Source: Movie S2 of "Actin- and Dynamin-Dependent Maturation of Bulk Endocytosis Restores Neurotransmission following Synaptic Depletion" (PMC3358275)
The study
The authors stimulate the motor nerve of isolated toad (Bufo marinus) iliofibularis muscle, film living nerve terminals by confocal microscopy, and test what actin and dynamin do in the uptake of presynaptic membrane that accompanies and follows strong stimulation.

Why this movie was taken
It is the actin-inhibitor condition, to be compared with untreated terminals. The preparation was treated with cytochalasin D (4 µM, blocks actin polymerization) for 40 min, then given FM1-43 (10 µM) for 5 min to label the presynaptic plasma membrane, washed, and stimulated at 20 Hz for 10 min. Filming began immediately after stimulation ended. Green is FM1-43, a dye that fluoresces strongly only when inserted in membrane, whether at the surface or in internalized compartments. Single panel; no clock or scale bar is visible in the first and last frames, and the frame interval is not stated.

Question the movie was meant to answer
With actin polymerization inhibited, do the width and outline of the nerve terminal and the distribution of dye within it change after stimulation, and if so how and when?

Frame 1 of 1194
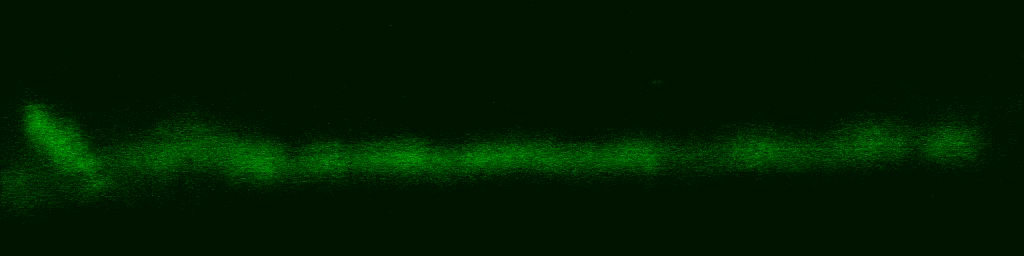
The system is a living toad motor nerve terminal, a long branch that normally runs along a muscle fibre and releases acetylcholine onto it. At 20 Hz, vesicles fuse with the plasma membrane faster than their membrane can be retrieved, so in other frog and toad terminals the surface expands and the excess is later recovered. Recovery uses clathrin- and dynamin-dependent vesicle formation, and after heavy activity also bulk infolding of large membrane pieces, for which actin filaments are often proposed to supply force or scaffolding. Cytochalasin D blocks filament growth here, so the movie tests whether the terminal can still reshape and internalize membrane without new actin polymerization.

Just after the train, the terminal is continuous and holds FM1-43 along its whole length. Its dye lies in broad swellings joined by dimmer, narrower stretches, probably varicosities, and a brighter oblique segment at one end may be a joining branch or the incoming axon. The label is diffuse, with neither discrete internal spots nor a sharp surface rim, although at this blur and noise surface membrane cannot be separated from small internal compartments. The terminal may already be swollen by added vesicle membrane, but without a pre-stimulus frame this width serves only as the baseline.

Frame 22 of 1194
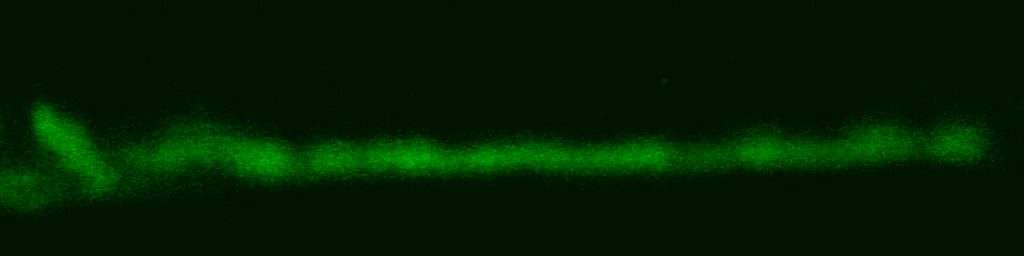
The terminal has not visibly reshaped or redistributed its membrane in this first stretch after the train. The same varicosities, joined by the same dim necks, persist along the branch at about the same width, and no internal spots or inward-growing patches of FM1-43 have appeared.

The label is stronger than at the start, but it dimmed, recovered and dimmed again along the whole branch on the way, which points to focus changes rather than dye uptake. Endocytosis would mainly relocate dye already in the membrane, and the free dye had been washed out. The oblique segment dimmed much less than the main branch, so it probably lies at a different depth.

Any surplus vesicle membrane could therefore still be on the surface. Yet this is too early to credit cytochalasin D: an untreated terminal might also look unchanged so soon, and single recycling vesicles are too small to resolve.

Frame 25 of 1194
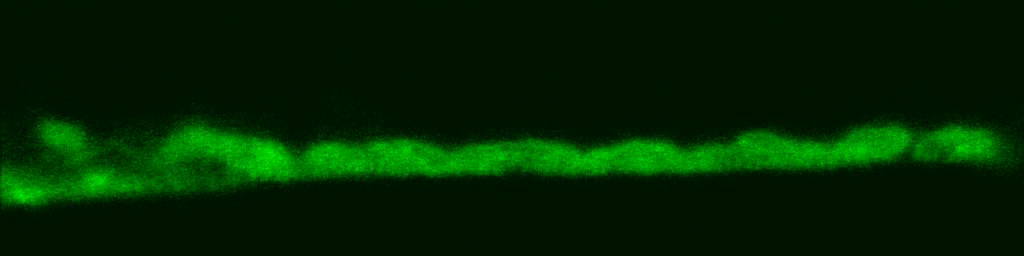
The terminal has probably not remodelled here; a different optical section through it has come into view. Within one frame the whole main branch brightens and sharpens, while the oblique segment shortens and a lower neighbouring branch appears. Membrane traffic would not strengthen dye everywhere at once while removing part of an adjoining process.

The better section corrects my earlier picture: most of the "dim necks" were partly out of focus, because the terminal is now almost evenly labelled, with scalloped varicosities along one side and a smoother opposite edge. True constrictions remain at the base of the chain and before the last swelling. This is a better baseline for width than frame 1.

FM1-43 fills the profile without a clear surface rim. Some dye may have been internalized during the train despite cytochalasin D, but a thick or grazing section of surface membrane would look similar. The dark gap near the proximal bend is probably unlabelled space between branches.

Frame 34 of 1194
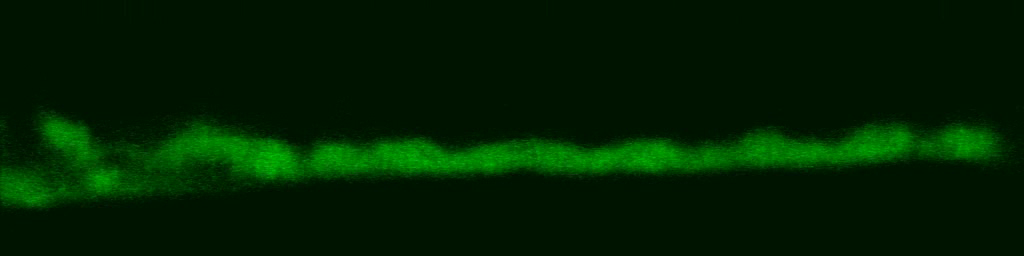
The terminal shows no clear remodelling here; its membrane keeps the same arrangement while the optical section probably drifts back toward the earlier depth. FM1-43 fades gradually along the main branch, the oblique segment lengthens again, the lower branch near the bend weakens, and the constriction before the last swelling becomes less distinct. Neighbouring processes changing in opposite directions fit a tilt or depth shift better than dye leaving the membrane, though bleaching or slow dye loss could add to the fading.

The chain looks slightly slimmer, but its edges dim with it and every varicosity stays in place, so this is not evidence that surplus membrane has been retrieved. Likewise, the dark gap at the bend looks larger mainly because the label around it fades, consistent with unlabelled space rather than a growing compartment. No discrete internal patches appear, so under cytochalasin D there is still no resolvable bulk uptake, although smaller vesicles could be forming unseen.

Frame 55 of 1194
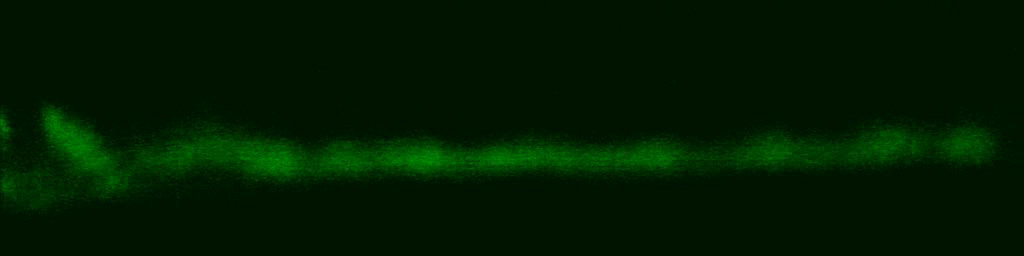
The terminal keeps its shape and membrane distribution through this interval, while the optical section passes through different depths of it. Partway through, the main branch sharpens again into the scalloped chain of varicosities seen earlier, and the oblique segment shrinks as the lower branch strengthens. That order then reverses, until FM1-43 suddenly looks dim and blurred along the chain and the oblique segment is long again. Vesicle retrieval would not undo and repeat itself like this across neighbouring processes.

The recovery also shows that the fading I noted at frame 34 was mostly loss of focus, with little bleaching or dye loss. In the sharpest view, the lower branch runs continuously to the base of the chain beneath the dark gap, supporting unlabelled space between two processes. Small bright points there do not persist, so they are not evidence of endocytic compartments. Under cytochalasin D, neither narrowing nor resolvable bulk uptake is evident yet, and width is best compared between matching sharp sections.

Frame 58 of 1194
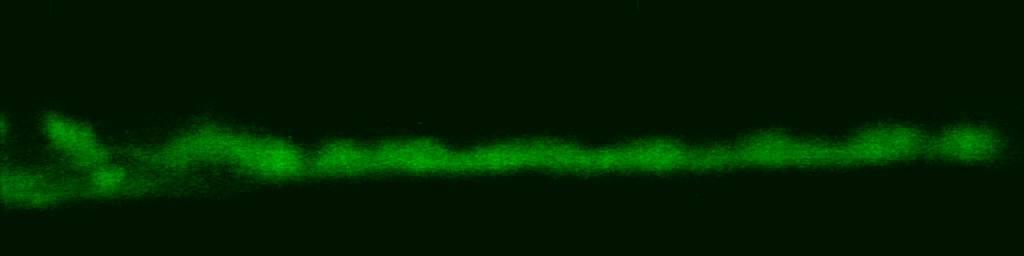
The terminal shows no sign of membrane retrieval here; the optical section has jumped back to the depth where the main branch is sharp. Within a single frame FM1-43 brightens along the whole chain, the scalloped varicosities and the constrictions at the chain's base and before its last swelling reappear, the lower branch strengthens, and the oblique segment shortens. With free dye washed out, membrane traffic could not relabel the whole branch that fast. The broader look of the branch compared with frame 55 is therefore not new swelling.

A rounded bright patch now sits where the oblique segment meets the lower branch. It is probably a small varicosity or the oblique process cut across as it changes depth, since it appears along with the focus shift; an endocytic compartment would have to persist at matching depth. With cytochalasin D present, the varicosities keep their places and their diffuse label, with no resolvable internal patches, although small-vesicle uptake remains untested.

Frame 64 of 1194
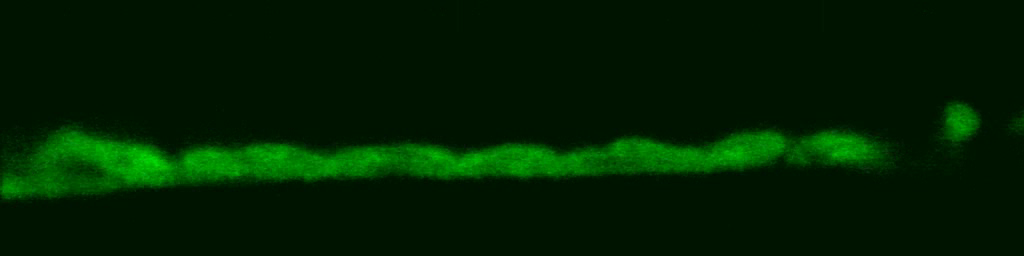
The terminal keeps its shape here while the whole preparation shifts along its long axis. First the section sharpens over the chain; then every varicosity and constriction moves together toward the proximal side, keeping order and spacing, and the oblique segment leaves the view. A small muscle movement or a recentring of the stage would do this, whereas remodelling would change the varicosities relative to one another.

The shift exposes a round, FM1-43-labelled profile beyond the swelling I had called the last. It lay outside the earlier field, so it is not new growth; faint label near its base suggests a more distal bouton joined by a thin or out-of-plane neck.

Between matching sharp sections, the chain's width and scalloped outline are essentially unchanged. Its label is slightly mottled, but a darker patch within the chain fades a frame later, so no lasting internal compartment is evident. With cytochalasin D present, surplus membrane has not visibly been cleared, though smaller vesicles remain unresolved.

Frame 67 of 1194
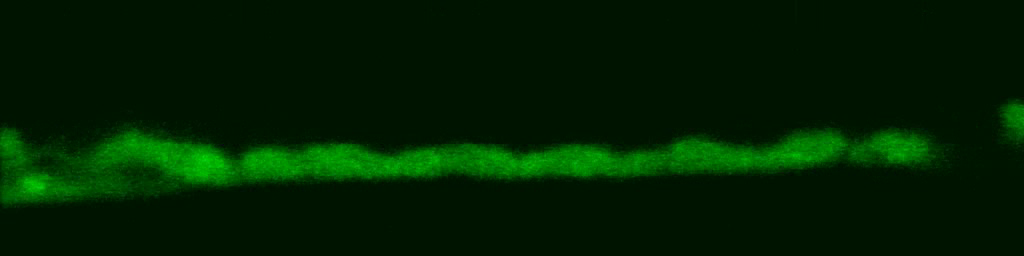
The terminal still has not remodelled; the tissue has slid back along its axis, reversing about half of the earlier displacement. The varicosities, the constrictions at the chain's base and before its last main swelling, and the distal round profile all move together with their spacing kept, which supports that profile being a fixed bouton. The chain's width and scalloped outline are unchanged, so no surplus membrane has visibly been retrieved.

The oblique process re-enters at the proximal edge, and the bright FM1-43 patch near its junction with the lower branch is visible again. Its return shows a reproducible structure, probably a small varicosity or a process cut across. An internalized compartment is not excluded, but having been out of view, it cannot be taken as newly formed.

The lower branch dims around the gap while the chain stays fairly sharp, probably a slight tilt or depth change. With cytochalasin D present, the chain's label remains diffuse, without resolvable bulk uptake.

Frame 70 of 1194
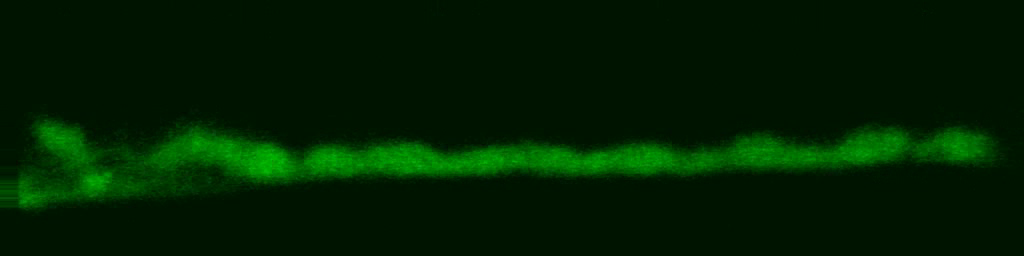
The terminal again keeps its form, and the whole preparation moves as one piece in the distal direction. The jump happens within a single frame, and the varicosities, the constrictions at the chain's base and before its last main swelling, and the dark gap keep their spacing. The distal bouton has only left the field; it has not retracted. The streaked, blank strip newly exposed at the proximal edge suggests the images were shifted to realign them, so some of the slides I put down to muscle or stage movement may be corrections for drift.

The oblique process is visible again, and the FM1-43 patch at its junction with the lower branch moves with its neighbours. That supports a fixed structure, probably a small varicosity or a process cut across, though an anchored compartment would also move this way. The lower branch and patch look fainter, probably from a depth change. With cytochalasin D present, chain width and diffuse label are essentially unchanged, so neither narrowing nor resolvable bulk uptake is evident.

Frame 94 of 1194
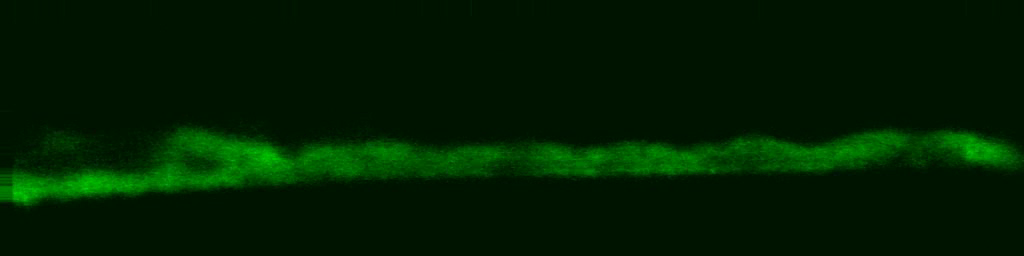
The terminal holds its form under cytochalasin D, while the optical section moves to a depth where the lower branch is in focus and the oblique process is nearly lost. The shift comes, partly reverses and comes again, with FM1-43 rising in one process as it falls in its neighbour, so it is not dye being moved by membrane traffic. Around frame 83 the chain looks about a third broader with its scallops flattened, but its width is back by the next frames. Motion across the scan would do this; swelling would not come and go so fast.

This depth helps settle two structures. The bright patch stays with the lower branch as the oblique process fades, so it is more likely a varicosity of that branch than the oblique process cut across, as I had allowed. The dark gap is now closed off between the two labelled strands, as expected for space between branches.

The chain is dimmer and more uneven inside, with a darker stretch near its middle that recurs at this depth. It could be an interior poor in labelled membrane, or simply focus. Its width and scalloped outline are otherwise essentially unchanged, and no discrete internal compartments persist, so retrieval of surplus membrane is still not visible.

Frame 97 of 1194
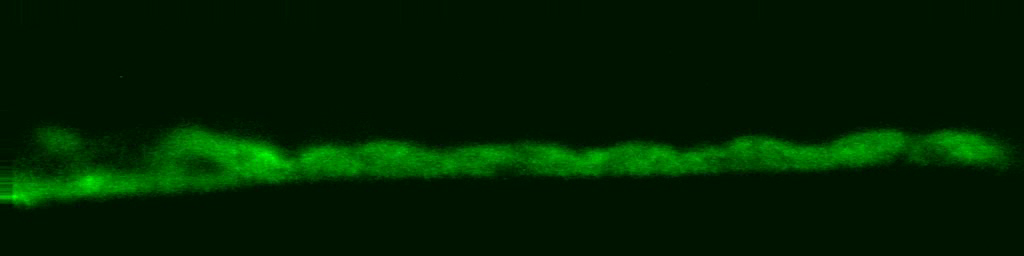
The terminal has not retrieved visible membrane here; a small depth change, mostly within one frame, has brought the chain back into sharper section. FM1-43 strengthens along all the varicosities together while the lower branch dims in places and the oblique process reappears as a rounded, isolated profile, probably cut across.

This largely answers the question about the darker mid-chain stretch: most of it fills with label as focus improves, so it was mainly a focus effect and not an interior cleared of membrane. A small notch remains at its lower edge, probably a shallow constriction between varicosities.

The patch on the lower branch looks more compact but has not moved, so it has probably come into focus; a varicosity still fits best, though a stationary internal compartment is not excluded. With cytochalasin D present, chain width and scalloping match the earlier sharp sections, and the label remains diffuse, without new resolvable internal patches.

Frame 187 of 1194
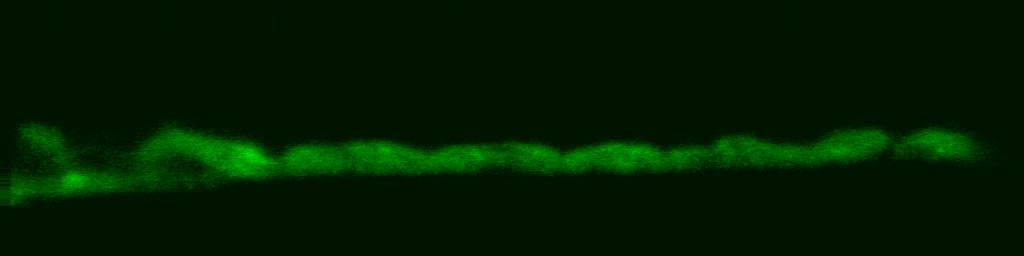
The chain becomes modestly slimmer under cytochalasin D, so some membrane may have left the surface, though depth is not excluded. Its width at half brightness is about 15% less than at frame 97. Part of the loss comes gradually, while FM1-43 stays bright. Near frame 151 every process then dims together within about one frame, the base of the chain and the lower branch included. That points to a change in illumination or detection, not membrane loss, and it makes the chain look narrower still. The constrictions look crisper, and the basal varicosity, lower branch and oblique process do not return to exactly the earlier depth, so the real loss of width is probably smaller than it looks.

The chain's last swelling, from here called the distal bouton, is cleanly separated from the last main swelling. That gap opened, partly filled and reopened as the oblique process lengthened and shortened, so it follows depth. The varicosities slide proximally together with their spacing kept, so the distal bouton has not retracted.

The oblique process now tapers down to the bright patch, which is probably a varicosity where the two processes meet or overlap, though a stationary internal compartment remains possible. The chain's label is diffuse, with mild mottling that recurs at fixed places and no new discrete compartments.

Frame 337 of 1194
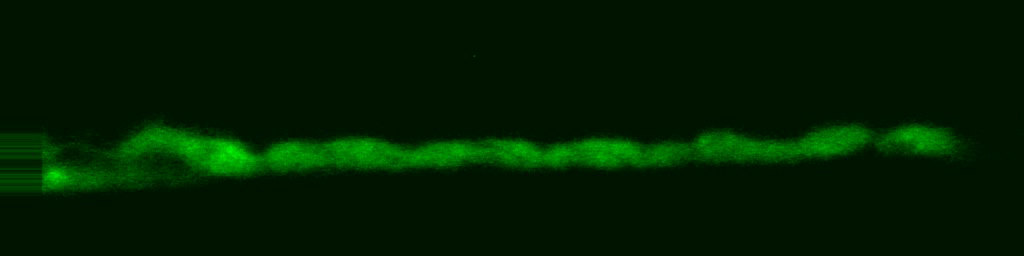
The terminal keeps its shape through this longer interval, so any surplus vesicle membrane left on its surface is not being cleared visibly. The slimming reached by frame 187 has neither progressed nor reversed: the chain has the same width, the same scalloped varicosities, the same constriction at its base and the same spacing out to the distal bouton. FM1-43 dims slightly along the chain partway and then recovers, while the distal gap blurs and clears again, which fits small focus changes.

The tissue drifts slowly in the proximal direction, and image realignment seems to correct only part of this. The oblique process is therefore mostly cut off by the edge of the recorded field, not retracted.

The bright patch keeps its place on the lower branch throughout, supporting a fixed varicosity or overlap of processes, though a stationary internal compartment is still possible. Elsewhere the label stays diffuse and mottled. This is compatible with cytochalasin D blocking bulk retrieval, but without the untreated terminal it cannot be attributed to the drug, and uptake into small vesicles would not be resolved.

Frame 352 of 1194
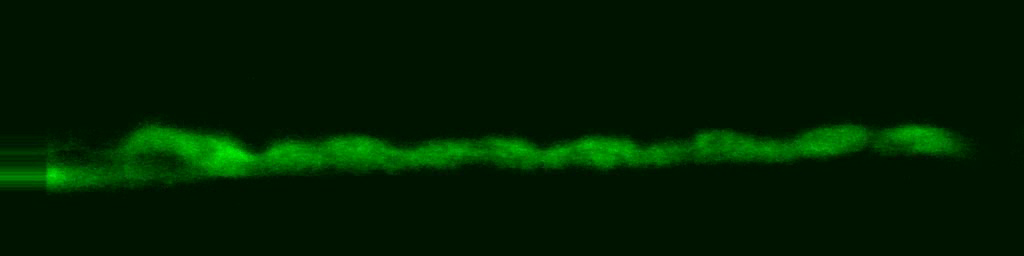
The terminal keeps its shape and membrane distribution over this short interval, so there is still no visible retrieval of surplus membrane under cytochalasin D. The varicosities, the constriction at the chain's base and the spacing to the distal bouton all persist. One frame before the end, however, the chain is reduced to a thin strand with its varicosities drawn out into straight columns to one side, and the normal outline is back straight afterwards. The terminal cannot rebuild itself that fast; more likely the tissue moved across the scan while the image was being built up.

The lower branch becomes more evenly labelled and the dark gap beside it better defined, while the last trace of the oblique process weakens; a small depth change would explain all three. The bright patch on the lower branch is increasingly cut off by the edge of the recorded field as the tissue drifts, so its apparent shrinkage says nothing about membrane uptake. Elsewhere the label stays diffuse, with no lasting internal compartments resolved.

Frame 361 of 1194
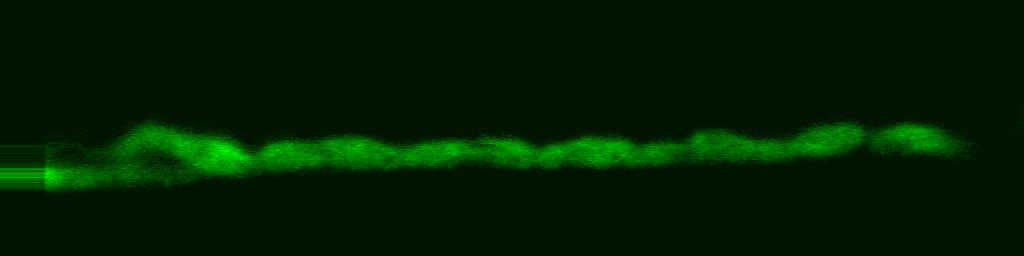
The terminal ends this interval with the same form it began with, so surplus membrane has still not been visibly retrieved under cytochalasin D. In between, the chain again collapses to a thin strand while some varicosities look drawn out sideways; next its far edge thins while the opposite side smears into a broad band, and then the original scalloped outline returns. Membrane retrieval could not narrow the terminal and restore it so quickly, varicosity by varicosity. More likely the tissue moved across the scan while each image was being built up, perhaps from a muscle twitch or a stage adjustment. A labelled profile appears briefly beyond the distal bouton as the tissue shifts proximally. It lies at the place where the round profile lay around frame 65, so it is that structure carried back into view, not growth.

Afterwards the constriction at the chain's base, the distal gap and the dark space beside the lower branch all recur in place. FM1-43 remains diffuse, with no lasting internal patches resolved; the slight raggedness of the edges at the end fits residual vibration, not membrane ruffling.

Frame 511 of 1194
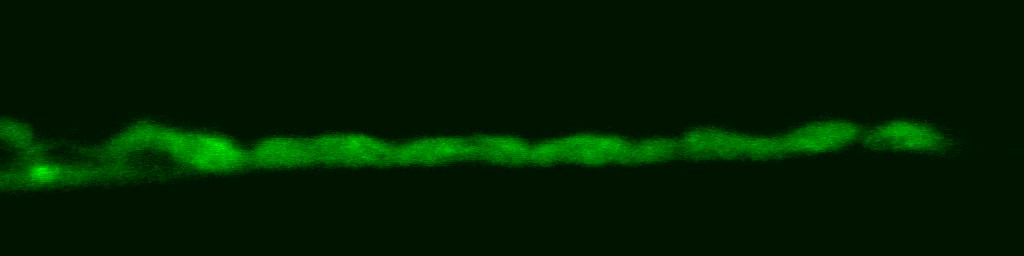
The terminal has kept its shape and membrane distribution through this long interval, nearly to the midpoint of the recording. The varicosities, the constriction at the chain's base and the gap before the distal bouton all persist at about the same width. The slight raggedness at frame 361 is gone, as expected if it was vibration, so surplus vesicle membrane has still not been visibly retrieved.

The recorded field gradually regains the proximal region. The oblique process returns, curving down to the bright FM1-43 patch, which confirms that it had been cut off and had not retracted. The lower branch continues past the patch, supporting a varicosity where the two processes meet or overlap. The patch comes back compact and bright, so a stable internal compartment is still possible, but nothing shows it forming.

Elsewhere the label remains diffuse, without lasting internal patches. This fits impaired bulk retrieval under cytochalasin D, but attributing it to the drug needs the untreated terminal, and small-vesicle uptake remains unresolved.

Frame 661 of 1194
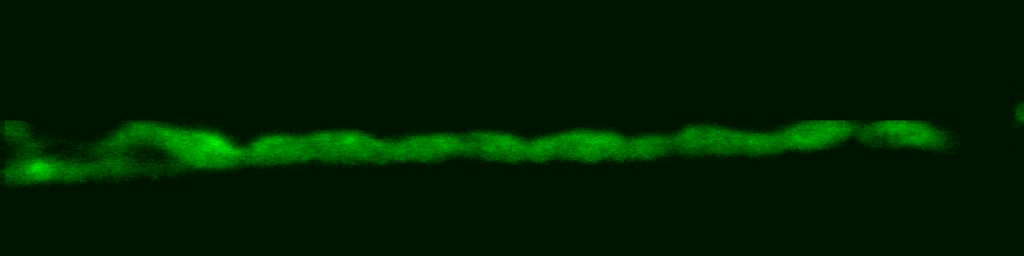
The terminal still has not visibly retrieved surplus membrane, now past the midpoint of the recording under cytochalasin D. The varicosities, the constriction at the chain's base and the gap before the distal bouton all persist. The chain's lower edge is slightly more wavy and its notches a little crisper, but its width is unchanged from frame 511.

The flat upper margins of the oblique process, the last main swelling and the distal bouton come from the edge of the realigned image, so they are not shrinkage. FM1-43 signal at the far distal edge lies at the same distance along the branch as the round profile seen around frame 65 and again near frame 357. It is therefore the same fixed structure re-entering the field with drift, and not growth.

The bright patch stays where the oblique process meets the lower branch, while label around it rises and falls with small depth changes. Its persistence fits a varicosity or overlap, though a stable internal compartment is not excluded. No new lasting patches are resolved elsewhere; small-vesicle uptake could still continue unseen.

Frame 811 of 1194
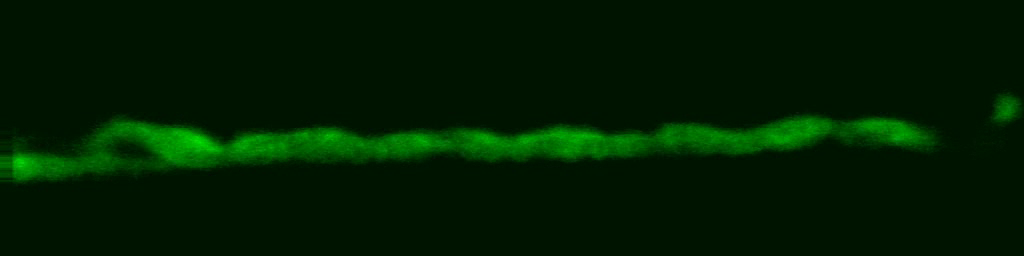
The terminal keeps its form under cytochalasin D, about two-thirds of the way through the recording, so surplus vesicle membrane is still not visibly retrieved. The same varicosities and the constriction at the chain's base persist at essentially the same width, while the whole preparation slides slowly proximally with its spacing kept. The rounded tops of the last main swelling and distal bouton are whole again, confirming that their flat margins were image clipping.

That drift brings the round profile beyond the distal bouton further into view. It is the FM1-43-labelled structure first seen around frame 65, still at the same distance from the chain, so it has neither grown nor been drawn in. Faint label beneath it again suggests a thin connection, so it is perhaps a further bouton of this branch, though a neighbouring branch is possible.

At the end, the lower branch becomes more even, the dark gap beside it is closed off and the distal gap partly fills, a combination seen before with depth changes. The bright patch is now largely cut off by the field edge, so its fate cannot be judged. Elsewhere the label remains diffuse, without new lasting patches that can be told from its fixed mottling.

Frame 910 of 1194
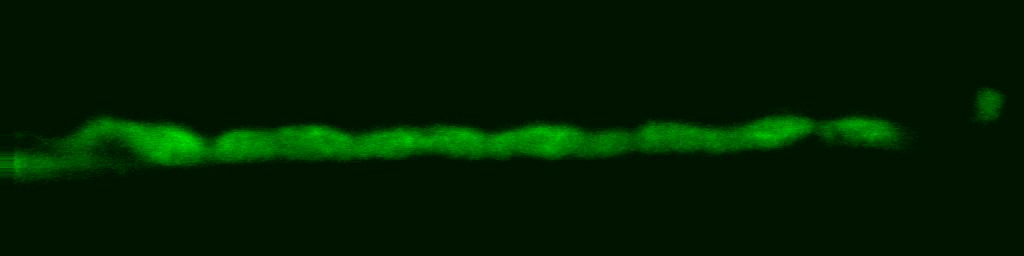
The terminal still shows no further loss of width under cytochalasin D, about three-quarters of the way through the recording. The chain keeps its varicosities while the tissue continues its slow proximal drift, carrying the round profile beyond the distal bouton along with it.

A thread of FM1-43 briefly shows between this profile and the distal bouton, clearest near frame 891, when the chain dims and the lower branch sharpens. It is probably a thin neck at another depth, as hinted at around frame 63, so the profile is more likely a further bouton of the same branch.

The distal bouton looks shorter and rounder at the end, but it had already become compact once, regained its tapered tip, and then lost it again. The lower branch dims and the constriction at the chain's base sharpens as the tip disappears, so a depth change through a sloping bouton explains this better than retraction. A dim bridge to the last main swelling persists, supporting a thin neck there too.

The chain's mottling recurs at fixed places, and one or two spots stand out a little more by the end. They may be small internal compartments or vesicle clusters, or parts of the varicosities coming into focus; small-vesicle uptake cannot be judged.

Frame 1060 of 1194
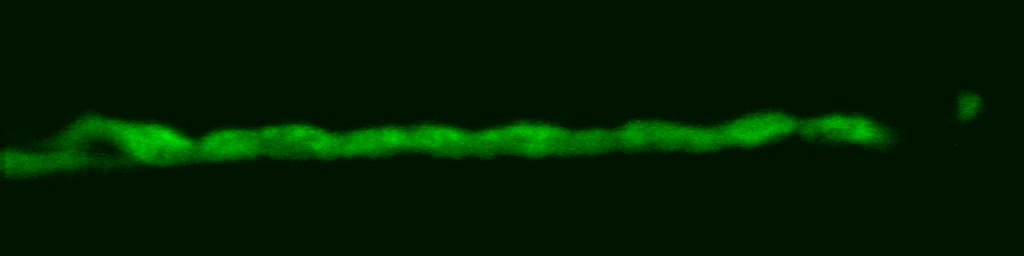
The terminal begins to show lasting brighter patches inside its varicosities, still without losing width, with nearly nine-tenths of the recording gone. Several small FM1-43 patches strengthen in the proximal half of the chain, keep their places relative to the constrictions, and are about a fifth brighter than the label around them. They blur when the section drops deeper, near frames 943, 977 and 999, and return at the same places afterwards, so they are reproducible structures and not noise. Dye may be gathering in vesicle clusters or endosomes despite cytochalasin D, but a slow drift in depth could also reveal uneven membrane that was already there.

The chain keeps its scalloped outline and the constriction at its base, while the tissue drifts slowly proximally. The thread between the distal bouton and the round profile beyond it reappears in the same deep frames, which supports a thin neck joining them. The distal bouton regains much of its tapered tip, so its shortening at frame 910 was a depth effect and not retraction.

The lower branch strengthens and closes off the dark space beside it partway through, then dims again, the familiar signature of small focus changes. The patches are small and faint, so any uptake is not yet the wholesale infolding expected of bulk retrieval; the untreated terminal is needed to judge the drug's part.

